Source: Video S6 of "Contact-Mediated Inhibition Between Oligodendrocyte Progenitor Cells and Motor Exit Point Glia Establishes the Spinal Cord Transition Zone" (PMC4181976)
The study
The authors film living, anaesthetised zebrafish embryos to ask how glia of the spinal cord and glia of the peripheral nerves are kept apart where motor axons leave the cord. They use transgenic labels, photoconversion and laser ablation of single cells.

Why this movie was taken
It is an ablation experiment. In a Tg(sox10:eos) embryo, sox10-expressing glial-lineage cells make Eos. UV at 48 hpf turned existing Eos from green to red; Eos made later is green, so cells with both look orange or yellow. The motor root glial cell progenitor was then laser-ablated (caption: 52 hpf; text: about 55 hpf). Arrows mark motor root glial cells before ablation. Both panels show the same movie: left annotated (coloured dots, followed oligodendrocyte progenitor cells, OPCs; open circle, cell processes), right plain. Lateral view, probably dorsal up, anterior left. Caption: 56 to 72 hpf, one image per 10 min; the printed clock runs 0 to 1290 min, longer than the stated 16 h. No scale bar seen.

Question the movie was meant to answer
How do OPCs and their processes behave near the motor exit point after the motor root glial cell is ablated?

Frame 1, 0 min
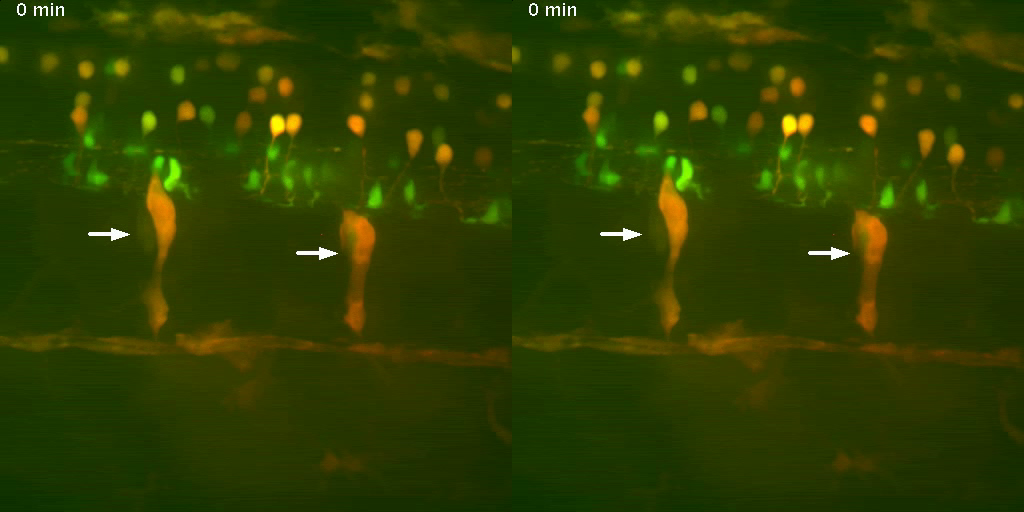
Motor axons leave the spinal cord at ventral exit points that cells normally do not cross freely: oligodendrocyte progenitors (OPCs) stay in the cord to myelinate central axons, while other glia ensheath the peripheral root. The experiment asks whether a root glial cell helps hold this boundary, by removing its progenitor and watching the OPCs nearby.

At this moment both motor roots are occupied. The arrows point at a faint cell on each root, carrying mostly new Eos and pressed against the anterior side of a much brighter body rich in old Eos. The faint cells are the root glia: they turned on sox10 after conversion, as reported for glia that come from the cord itself. The bright, old-Eos bodies, with a dorsal tip and a long ventral stalk, are probably dorsal root ganglion cells, with Schwann-lineage cells below. In similarly converted larvae, ganglion and Schwann cells keep old Eos and root glia do not (PMC7886336).

Ventral cord cells also carry almost only new Eos, as expected of young OPCs. Two bright ones sit at the top of the anterior ganglion, yet none lies out on a root.

The rounder dorsal cells, many with old and new Eos, are probably interneurons, and the strand below is probably Schwann cells on the lateral line nerve. With both arrowed cells present, this is the pre-ablation baseline.

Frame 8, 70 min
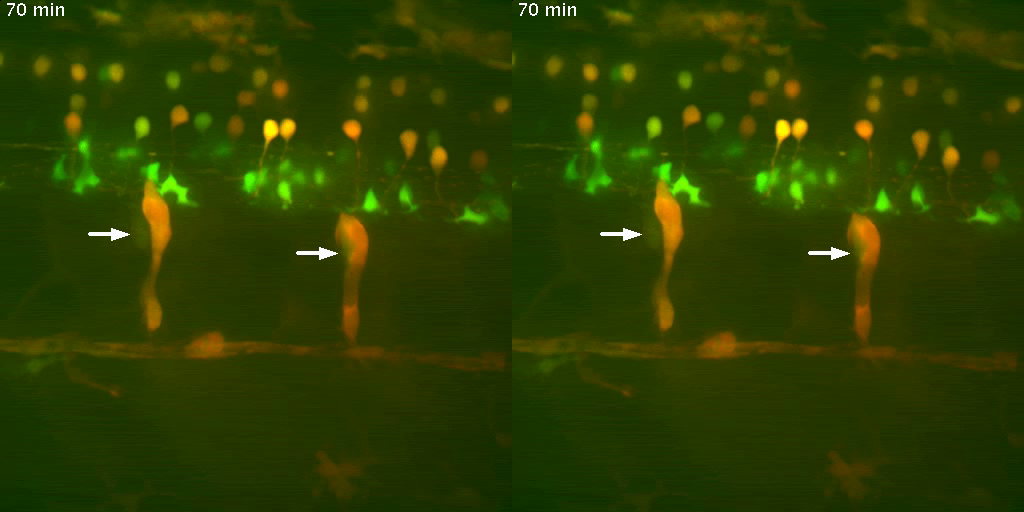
While the arrowed root glia are still in place, the OPCs are actively remodelling but stay inside the cord. The bright OPC beside the anterior root changes from a curved, upright cell to a triangular one. By 70 min it is a low, branched cell whose body has settled toward the ventral cord edge, against the top of the old-Eos ganglion body. Between the roots, another OPC also lies lower and extends short ventral processes. Neighbouring interneuron bodies shift only slightly together, so this is cell movement rather than drift. OPCs elsewhere probe their surroundings with actin-driven processes, and these are probably doing the same. None enters a root, which fits a barrier at the exit point but does not yet test it. The faint root glia themselves barely change shape.

The OPCs' new-Eos signal also looks brighter, probably from continued sox10-driven synthesis.

On the nerve below, a spread sox10-lineage cell draws into a compact body by 40 min. It could be a Schwann cell rounding up or a migrating crest-derived cell; no division is visible.

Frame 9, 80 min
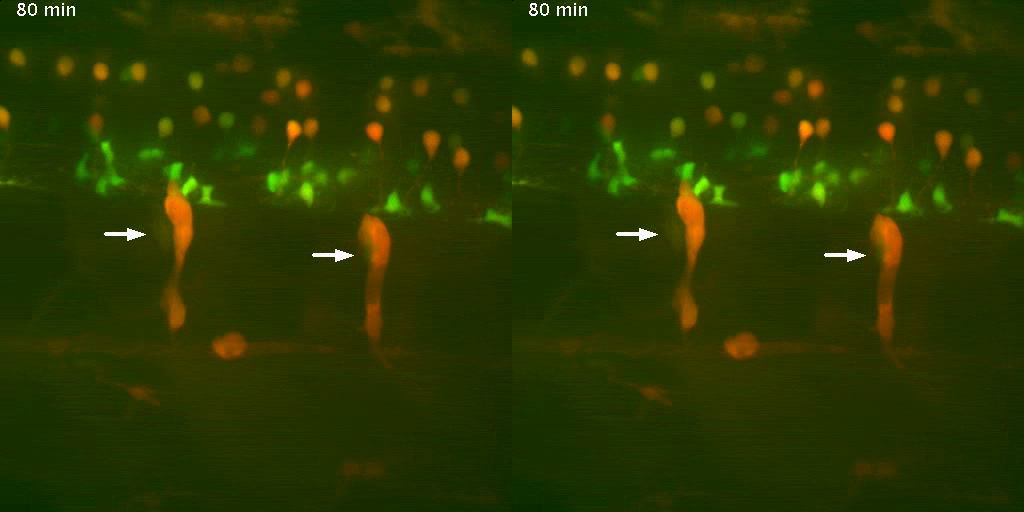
The bright OPC beside the anterior root now appears as two cells. At 70 min it was one branched shape with two lobes joined by a bridge; by 80 min an oblong body lies against the top of the old-Eos ganglion body, and a separate hourglass-shaped body sits just posterior, with a flat process along the ventral cord edge. A third cell still caps the ganglion. Zebrafish OPCs do divide while migrating, so this may be the end of a division, but no rounded mitotic cell was caught. Two touching OPCs may simply have parted, in which case my earlier "one cell" was wrong.

The faint arrowed root glia are still present and no OPC body enters either root, so this remains baseline. The compact cell on the nerve is rounder but has not travelled.

The whole embryo shifted together and new Eos dimmed in many cells at once, while the nerve faded. Ten minutes is too short for such turnover, so this probably reflects repositioning or refocusing.

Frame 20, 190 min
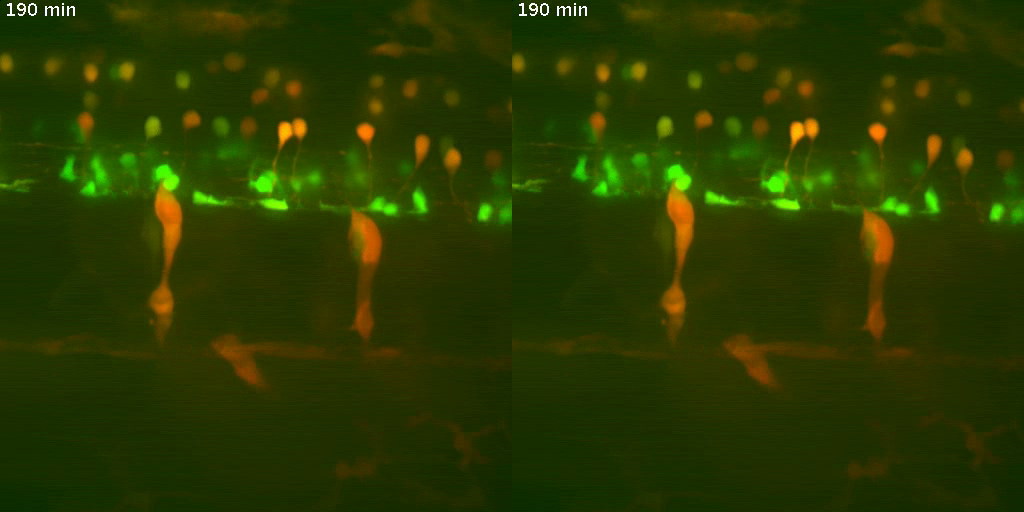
The OPCs are dispersing along the ventral edge of the cord, but none has entered a root. The hourglass-shaped OPC moves steadily posteriorly from the anterior root, stretching into a wedge with a long leading process. Between the roots, a cell emerges from the OPC cluster by 170 min and flattens against the ventral edge by 190 min. OPCs above the posterior root also lie flatter. The OPC left at the anterior ganglion goes from angular to round by 140 min, then presses against the capping cell. It may be retracting processes or preparing to divide, but no division is visible.

The arrows disappear after 150 min, yet the faint new-Eos root glia they marked remain on both roots at 190 min. The anterior one is even somewhat brighter, probably still accumulating Eos, so neither has been ablated yet. The distal anterior swelling, which keeps old Eos and is probably Schwann-lineage, narrows into a rounded body on a thin stalk, perhaps remodelling.

The compact cell on the nerve spreads again and extends ventrally without visible division, favouring a motile crest-derived cell.

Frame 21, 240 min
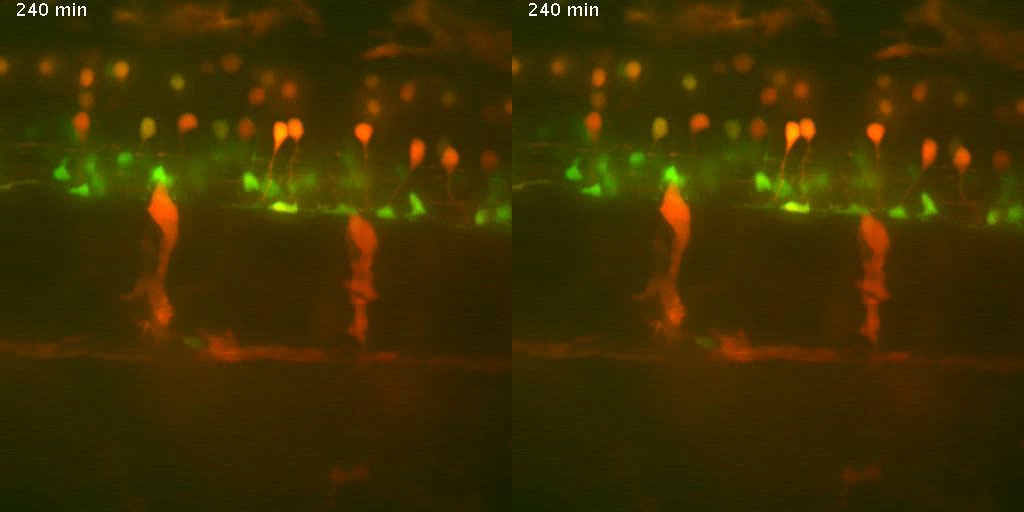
The arrowed root glia have disappeared from both roots, so the ablation most likely fell in the unfilmed 50 min before this frame. At 190 min the faint new-Eos cell still lay against each ganglion body; at 240 min neither is distinguishable, while the ganglion bodies rich in old Eos survive. At the posterior root the ratio of new to old Eos at the glial cell's place falls from about twice that of the ganglion beside it to the same value. The loss is less certain anteriorly, where the cell was fainter. New Eos dims in many cells and the background changes, but interneurons keep about 70-100% of theirs, so imaging alone does not explain it.

A small new-Eos body now lies near the nerve at the anterior root's foot, possibly debris. The old-Eos cells farther down both roots become irregular, with side processes or knobs; nearby laser damage, clearing of debris and ordinary probing could each do this.

No OPC body has entered either root. The two rounded OPCs above the anterior ganglion are replaced by one pointed body, and the wedge-shaped OPC is gone from its place. Another OPC, or its broad process, lies flat at the top of the posterior ganglion.

The nerve-associated cell withdraws its ventral extension and realigns with the nerve.

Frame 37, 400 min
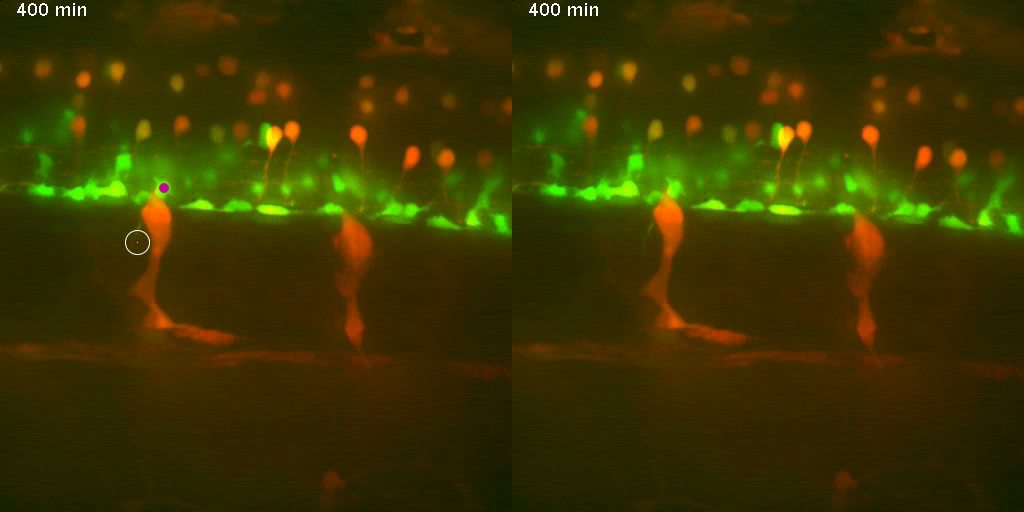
An OPC at the anterior exit point now appears to send a fine process out of the cord, the first crossing seen here and roughly three hours after the root glia were lost. The followed cap OPC swells into lobes around the ganglion's tip by about 320-350 min, then shrinks low against it. By 400 min a thin new-Eos strand lies beside the ganglion body, within the circle. Its link to the cap is faint; it may instead come from a dim OPC just anterior to the ganglion. No OPC body has left. This could be an early response to the empty exit point, but OPCs also sample the periphery at unablated roots, so a process alone does not show it.

Elsewhere, OPCs settle into a row of flattened cells along the ventral cord edge, while one climbs dorsally to the interneurons. The extra new Eos over one interneuron is probably overlap with that OPC, not renewed sox10 expression.

A cell that seems to have lifted off the lateral nerve elongates against the anterior root's foot, probably a motile crest-derived cell. The small new-Eos body nearby has almost faded, which fits debris, though it may have left focus. Old-Eos cells on the posterior root withdraw their side branches, so they were not lastingly damaged.

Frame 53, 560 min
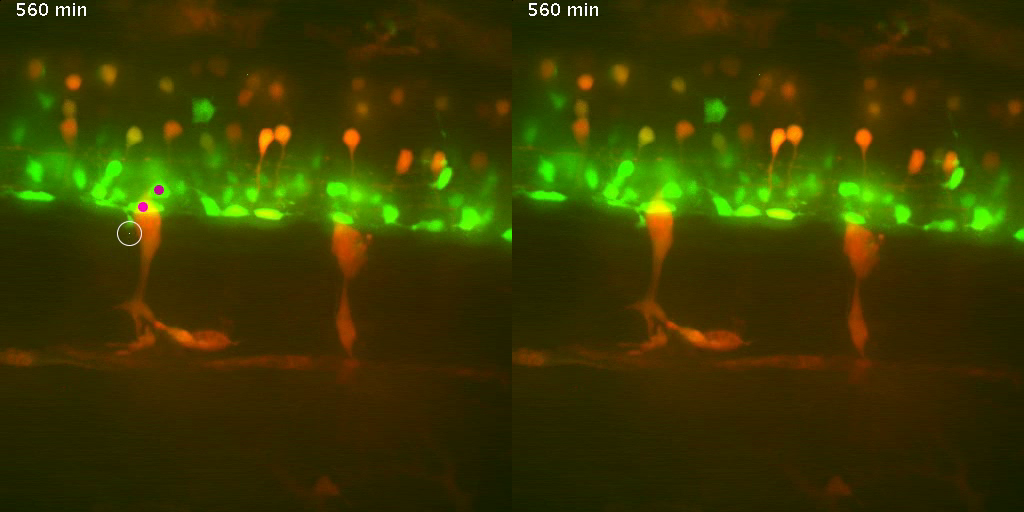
An OPC has reached out of the cord, touched the anterior ganglion body and pulled back, while its own body stayed at the exit point. By 430 min a flattened OPC just anterior to the root, probably the source of the 400 min strand, extends a process around the underside of the ganglion's upper body. By 450 min this has shortened to a stub near the cord edge as the OPC slides onto the ganglion's top. The stub almost vanishes by 530 min, a faint process reaches ventrally again at about 550 min, and by 560 min only the stub remains. OPCs elsewhere are repelled by contact with root glia (PMC10562931), but no such cell is visible here, so this retraction is more likely ordinary probing or a response to the ganglion. The repeated attempts, with no root glial cell in the way, may be a first sign of a weakened barrier.

The climbing OPC moves past the interneuron, which again shows mainly old Eos, confirming overlap, and settles dorsally.

A thin sox10-lineage process or cell projects posteriorly from the posterior root at about 430-480 min, then disappears, while the anterior root's foot forms branches and a spindle-shaped swelling. Peripheral cells remain motile.

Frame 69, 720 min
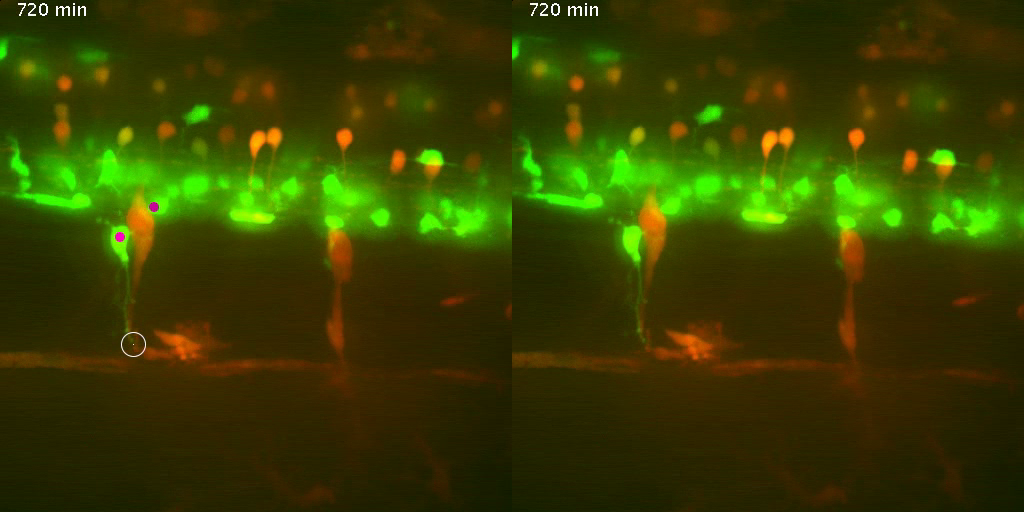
An OPC has now left the cord along the anterior root, cell body included. From the stub held at the exit point until 590 min, it extends a beaded process ventrally by 610 min. Its body follows by 640 min and parks beside the ganglion's upper body, the place the root glial cell held at 190 min, with fine processes crossing the ganglion and reaching back toward the cord. The body then stays put while a leading process lengthens, reaching almost to the lateral nerve by 720 min. This looks like guided migration along motor axons: probing, then body translocation, then renewed extension. The second followed OPC stays in the cord.

Other work reports that OPCs leave the cord after root glia are ablated, but not after nearby regions are (PMC6190867), so loss of that cell is the likely cause. The surviving ganglion did not stop the OPC.

At the posterior root, an OPC process begins to slide down the ganglion's anterior side by 690 min, without a body. At the anterior root's foot the old-Eos branches are lost as the spindle-shaped cell separates.

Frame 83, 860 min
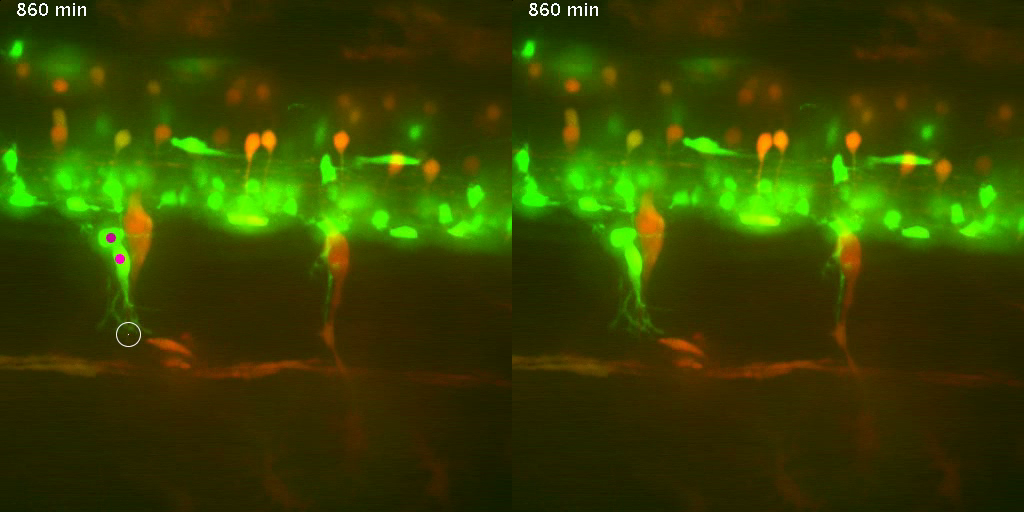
A second OPC has left the cord at the anterior exit point. It stays at the cord edge behind the ganglion until 740 min, slides onto the ganglion's top by 770 min, then arches over it. By 810 min it is stacked against the first OPC and by 840 min it has rounded up outside the cord. This body moved quickly without a long process of its own being visible first, so it probably followed a path already opened by its neighbour. OPCs elsewhere tend to repel on contact, yet these two stay touching.

The first OPC's body shifts only slightly ventrally, while its single leading process becomes a spreading tuft that stops short of the lateral nerve. It has probably switched from advancing to exploring, over distal root where little labelled glia remains.

At the posterior root, which also lost its marked root glial cell, an OPC at the top now sends a fine process far along the ganglion and root, but no body follows. The detached spindle-shaped cell contracts, then elongates along the nerve.

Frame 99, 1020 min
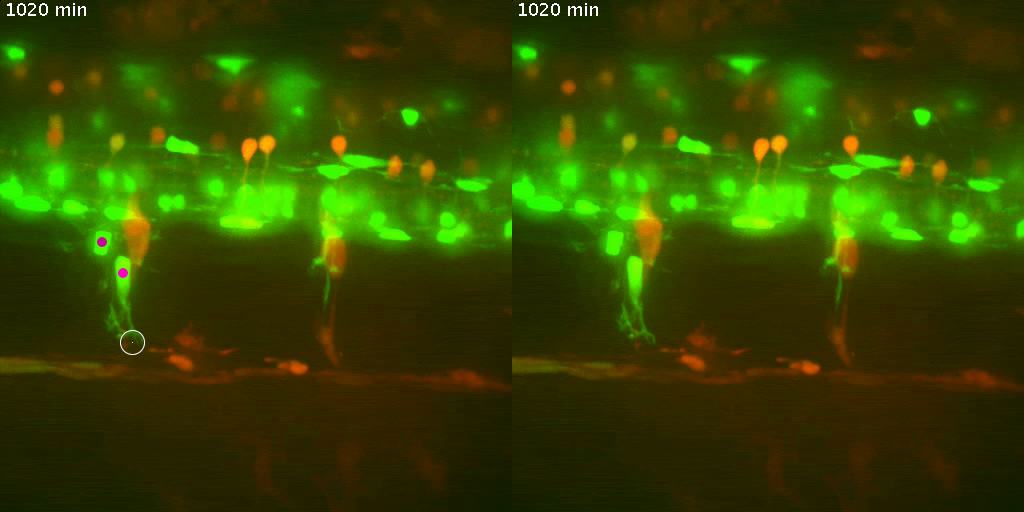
The two escaped OPCs are spacing out while staying outside the cord, so the exit has lasted. Their bodies still touch at 890 min, part over the next 50 min, then hold a clear gap to 1020 min. My earlier contrast with contact repulsion was therefore premature: the contact was temporary, and delayed repulsion could explain the separation, as could the lower cell simply advancing. The upper OPC becomes blocky and sends fine processes anteriorly, off the root. The lower one slides slightly ventrally, and its tuft keeps reshaping without clearly reaching the lateral nerve, probably testing axons or other cells there.

Another OPC lies against the top of the ganglion from about 890 min but does not follow. At the posterior root, the fine process persists without a body, while an upright OPC above it flattens by 940 min.

On the nerve, clustered crest-lineage cells round up by 890-910 min, then spread as separate bodies; division or regrouping could explain this. More bright new-Eos cells appear dorsally, probably dispersing OPCs.

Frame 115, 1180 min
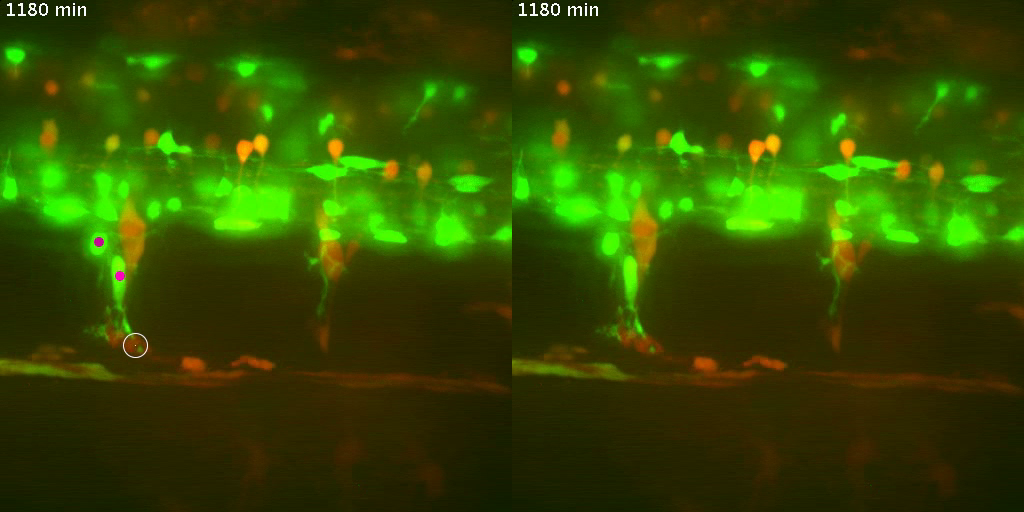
The escaped OPCs now hold their positions, while the lower one's process tuft repeatedly meets peripheral sox10-lineage cells. By 1050 min a nerve-associated cell stretches a thick process to the tuft's tip; the contact opens by 1070 min, re-forms around 1100 min and is gone by 1150 min. By 1180 min a cell or broad process carrying old Eos lies among the tuft's ends, and the body count on the nerve does not show which cell supplied it. The tuft had fanned anteriorly by 1150 min but never extends along the nerve. This supports my earlier guess that it tests other cells there; contact with Schwann-lineage cells may stop the OPC, although its body had already nearly stalled, and overlap in depth could mimic contact.

The upper OPC rounds slightly without dividing, and no third body leaves the cord. At the posterior root the fine OPC process persists, while an old-Eos branch or separate cell appears on the posterior side of the ganglion and the distal old-Eos cell shortens, again suggesting ordinary remodelling of the crest-derived cells.

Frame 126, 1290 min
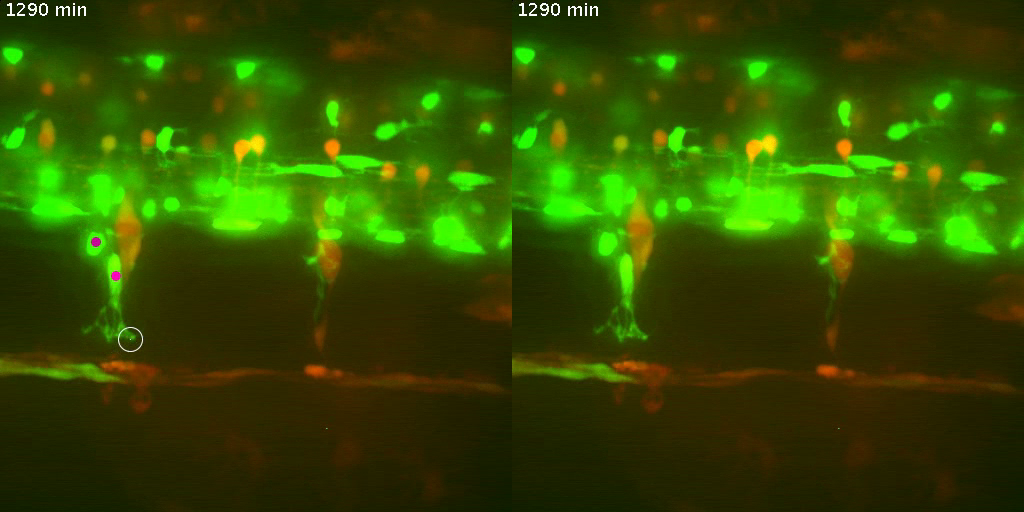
The two escaped OPCs remain outside the cord to the end, with no third body following, so their exit has been stable for hours. The old-Eos cell leaves the lower OPC's tuft by 1200 min and lies posteriorly on the nerve. Yet the tuft does not advance into the freed space: it shortens slightly and opens into a fan of knob-tipped branches. This weakens my suggestion that continuing contact holds this OPC back; lasting repulsion or its own switch to exploring could explain the stall.

A nerve cell, perhaps the same one, returns beneath the tuft by 1270 min and extends ventrally, leaving a gap, while another travels to below the posterior root. The old-Eos side branch at that root's ganglion is gone by 1240 min, and the OPC process there still has no body following.

Dorsally, a flattened OPC lengthens anteriorly, perhaps along axons. Both roots lost their marked root glia, yet OPC bodies escaped at only one, so loss of that cell seems to permit exit without forcing it within this time. The ganglia stay in place beside the escape, so they are not the barrier.

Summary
Motor axons leave the spinal cord at exit points where glia normally keep central and peripheral cells apart. At 0 min, a faint root glial cell with mostly new Eos lies on each root, beside a brighter body rich in old Eos that is probably the dorsal root ganglion; OPCs stay in the cord. OPCs spread along the ventral cord edge while both root glia persist to 190 min. After an unfilmed gap, at 240 min, neither is distinguishable, although both ganglia remain. At the anterior exit an OPC process crosses by 400 min, withdraws by 450 min and probes again briefly at 550 min. It then extends down the root, its body follows by 640 min, and its leading process nears the lateral nerve by 720 min. A second OPC follows and is outside by 810 min. They touch at 860 min, separate by 940 min and remain outside to 1290 min. The lower cell's process becomes a branched tuft that stops short of the nerve. At the posterior root, an OPC process descends from about 690 min, but no body. Crest-derived cells along the nerve detach, spread and regroup.

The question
Once the root glia are gone, OPCs no longer stay behind the anterior exit: processes cross first, then two cell bodies, the first within about 400-450 min of the loss. The 190 and 240 min frames bracket the loss, 560 min shows both OPCs still at the exit, and 860 and 1290 min show both outside. In another movie of the study, at a root with its glial cell, an OPC touches it and stays in the cord. Later work reports OPC exit after ablating root glia but not after ablating nearby regions (PMC6190867), so the cause is well supported, although this movie has no untouched root. The ablation itself is not filmed, the anterior cell was faint, and the posterior root lost its cell too, so it is not a control. Root glia and OPCs share a progenitor (PMC6190867), so the label alone cannot exclude replacement root glia among the escaping cells.

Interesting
1. The second OPC exits beside the first without a long process of its own seen beforehand, then parts from it. The first may open a path, followed by contact repulsion, which spaces OPCs inside the cord (PMC8766310). Confidence is low to moderate, from one pair. Ablating the leader before the follower exits, or imaging faster, would test this.

2. The lower OPC's tuft stops short of the lateral nerve, even after a nerve-associated cell leaves it. The OPC may lack a suitable axon to follow, or Schwann-lineage cells may repel it. The stall is clear; its cause is uncertain. Labelling axons and ablating nearby Schwann cells would separate these.

3. Both roots lost their glia, yet only the anterior one lost OPC bodies from the cord. Exit may need an OPC that happens to probe there, or the posterior OPC may simply be later, since its process went out about 290 min after the first anterior one. Confidence is low, from two roots. Filming longer, and counting exits against the number of OPCs near each ablated root, would test this.

